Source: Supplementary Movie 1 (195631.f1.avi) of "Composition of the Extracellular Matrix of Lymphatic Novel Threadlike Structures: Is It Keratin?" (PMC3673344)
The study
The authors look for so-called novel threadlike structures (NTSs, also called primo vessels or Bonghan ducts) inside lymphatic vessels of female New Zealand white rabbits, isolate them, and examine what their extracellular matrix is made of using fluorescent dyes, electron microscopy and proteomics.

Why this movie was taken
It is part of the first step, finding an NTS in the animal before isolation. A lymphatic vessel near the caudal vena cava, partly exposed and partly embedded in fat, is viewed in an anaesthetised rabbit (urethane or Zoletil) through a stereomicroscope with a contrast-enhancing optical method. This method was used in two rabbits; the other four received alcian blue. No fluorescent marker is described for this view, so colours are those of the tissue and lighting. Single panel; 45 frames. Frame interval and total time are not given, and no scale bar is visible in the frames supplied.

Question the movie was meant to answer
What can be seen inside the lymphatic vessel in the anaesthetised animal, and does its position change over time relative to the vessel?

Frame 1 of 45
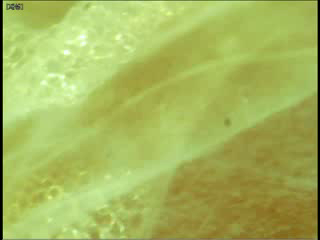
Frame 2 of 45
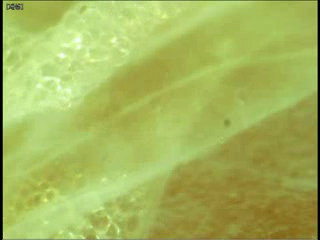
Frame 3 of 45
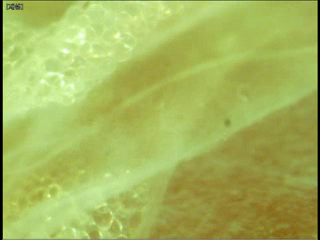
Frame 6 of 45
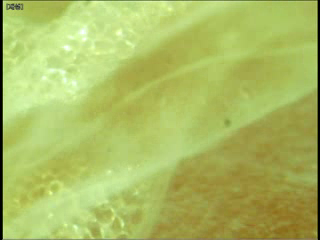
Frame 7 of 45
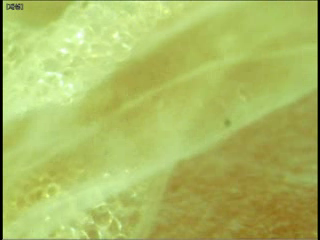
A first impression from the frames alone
The strand's middle repeatedly crosses the vessel independently of its walls. Seen: the strand lies straighter when fat and walls are carried toward the fat-covered end (frames 2, 7, 37, 39, 44). It bows toward the fat-side wall when they return (frames 3, 8, 26, 36), moving farther sideways than both walls and their surface marks. Its exposed end stays nearly with the wall, and it shows no net travel along the vessel. Inference: the middle is compliant, not bonded to the near wall, and driven passively from outside. This directly answers the movie's question, but it does not establish an NTS: a clot strand, valve edge or wall fold could flex the same way.

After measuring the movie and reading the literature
Thread in lymph vessel bends with breathing
In one movie of one rabbit, a pale thread that appears to lie inside a lymph vessel bends sideways relative to the vessel walls by about 7% of the vessel width, in step with tissue motion that the authors put down to breathing, while its visible end moves with the wall, so it flexes rather than drifts freely.

No section, depth map or breathing record exists for this strand, so its identity, its place in the lumen and the cause of its motion remain untested. What can be tested is how it moves.

The first reader said that the middle of the pale strand moves independently of the vessel walls. It does. In 42 of 45 frames it lies more than 1.3 px from its mean position relative to the walls; none of seven margin segments does so in any frame. The swing is 7.1 px against a margin noise near 0.3 px, and subtracting the two margins directly gives the same trace. All nine named frames tested have the sign the reader gave. A dust speck fixed to the optics barely moves.

Motion peaks in the middle and falls to margin level at the exposed end, and also along the faint fat-side continuation, though further out the track probably failed. One bulge shape holds 98% of the variance. This looks like a strand held at its ends, not a free one. 'Crosses the vessel' is too strong: the swing is about 7% of the width. Travel along the vessel could not be tested.

The bow follows the difference in axial motion between fat and muscle (r -0.963), and half of the movie predicts the other half (R2 0.91 and 0.96). The motion is periodic. Vessel width changes by less than 1 px, against pumping. Passive bending during breathing, as the reader inferred, fits best, but this is correlation. One test went against the simplest version: shortening between two wall points explains only half of the variance and is about twofold too small. Hidden anchors or tilt out of the plane could make up the rest, so parallax is not excluded, though a wall mark showed little roll.

The source paper already says that the thread moves up and down with breathing and is 'freely movable'. The pixels add a wall-referenced size, an end that moves with the wall and tight coupling to tissue motion, for one strand. 'Freely movable' needs qualifying. Other papers call such threads floating, and one also adhered; the 2008 optical-method paper could not be read.

A valve edge or wall fold would flex the same way, and Figure 3 shows the labelled structure against a membrane projecting into the lumen (my reading). Fibrin is also possible: threads in blood vessels disappeared with heparin. The motion is real, reported in outline, and mechanically ordinary.

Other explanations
Identity rivals (1, 2) are compatible with the mechanics above; motion rivals (3-5) compete with it.
1. Free edge of a valve leaflet or infolded wall (about 30-35% for identity). For: attached end, long smooth edge; Figure 3(a) shows membranes projecting into the lumen where the NTS is labelled (my reading). Against: no paired leaflets or sinus identified. Not tested.
2. Fibrin/clot strand (about 25-30% for identity). For: intravascular threads reported to vanish with heparin. Against: that evidence is from blood vessels; the authors report rod-shaped nuclei in isolated specimens, not shown to be this strand. Not tested.
3. Parallax from vessel rolling or tilt (about 15%). For: depth unknown; a few degrees would suffice; the slack-string test failed in size. Against: a wall mark left out of the fit shows only 0.28 px normal residual, and the motion vanishes at one visible end. Not excluded for deep layers.
4. Lymph flow or vessel pumping (about 10%). Against pumping: width range 0.74 px, r -0.18. Flow without calibre change is untested.
5. Camera drift, compression or exposure steps (<2%). Blocky frames 1, 6, 33, 40 and brightness steps exist, but 0 of 7 margin segments show the motion and dropping those frames changes nothing.

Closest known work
Nearest: PMC3673344 (source, opened): same strand, moves with breathing, 'freely movable'. Left as new: wall-referenced size, single-bulge shape, end that moves with the wall, and coupling to tissue strain, for one strand.
PMC4791497 (opened, passages): mobile floating thread in a lymph vessel, stays unbroken when the vessel is moved by forceps; no wall-referenced motion in the passages read.
PMC3703348 (opened, passages): threads in rabbit lymph vessels called floating and also 'not floating but adhered'; attachment resembles this, no bending measured.
PMC4562098, PMC4247911 (opened, passages): floating lymphatic threads; both cite Lee & Soh 2008, Lymphology, on the contrast-enhancing optical method for a duct floating in a rabbit lymph vessel. That paper may already describe this motion; I could not read it.
PMC3687598, PMC3710608 (opened, passages): intravascular threads attributed to clotting because heparin abolished them.
PMC6650476, PMC10044971 (lymphatic valve mechanics): seen in search only, not opened.

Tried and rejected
Drift: affine and margin-only references agree. Compression/exposure steps: correlation unchanged without frames 1, 6, 33, 40. Calibre change as driver: range 0.74 px. Near-wall roll: 0.28 px normal residual at the one usable wall mark; weakened, not eliminated for deep layers. Simple wall-chord shortening: half the variance, about twice the expected slope; insufficient alone. Phase-fold at 0.2995 cycles/frame: harmonic alias (single-harmonic R2 0.07 there); its phases were not used. Rate dependence: none clear with the fat-muscle predictor (r -0.13), but with fat displacement alone the leftover did correlate with velocity (r -0.48), so a lag is not ruled out. Grid patches correlated with the strand: (140,112) r 0.93, sd 1.13; (230,60) r 0.91; (100,122) r 0.83; these probably contain strand, so were not counted as wall. Two grid patches had large axial residuals (1.95 px at (215,130), probably the fixed dust; 1.00 px at (230,60)). x about 45 line track: probable tracking failure.

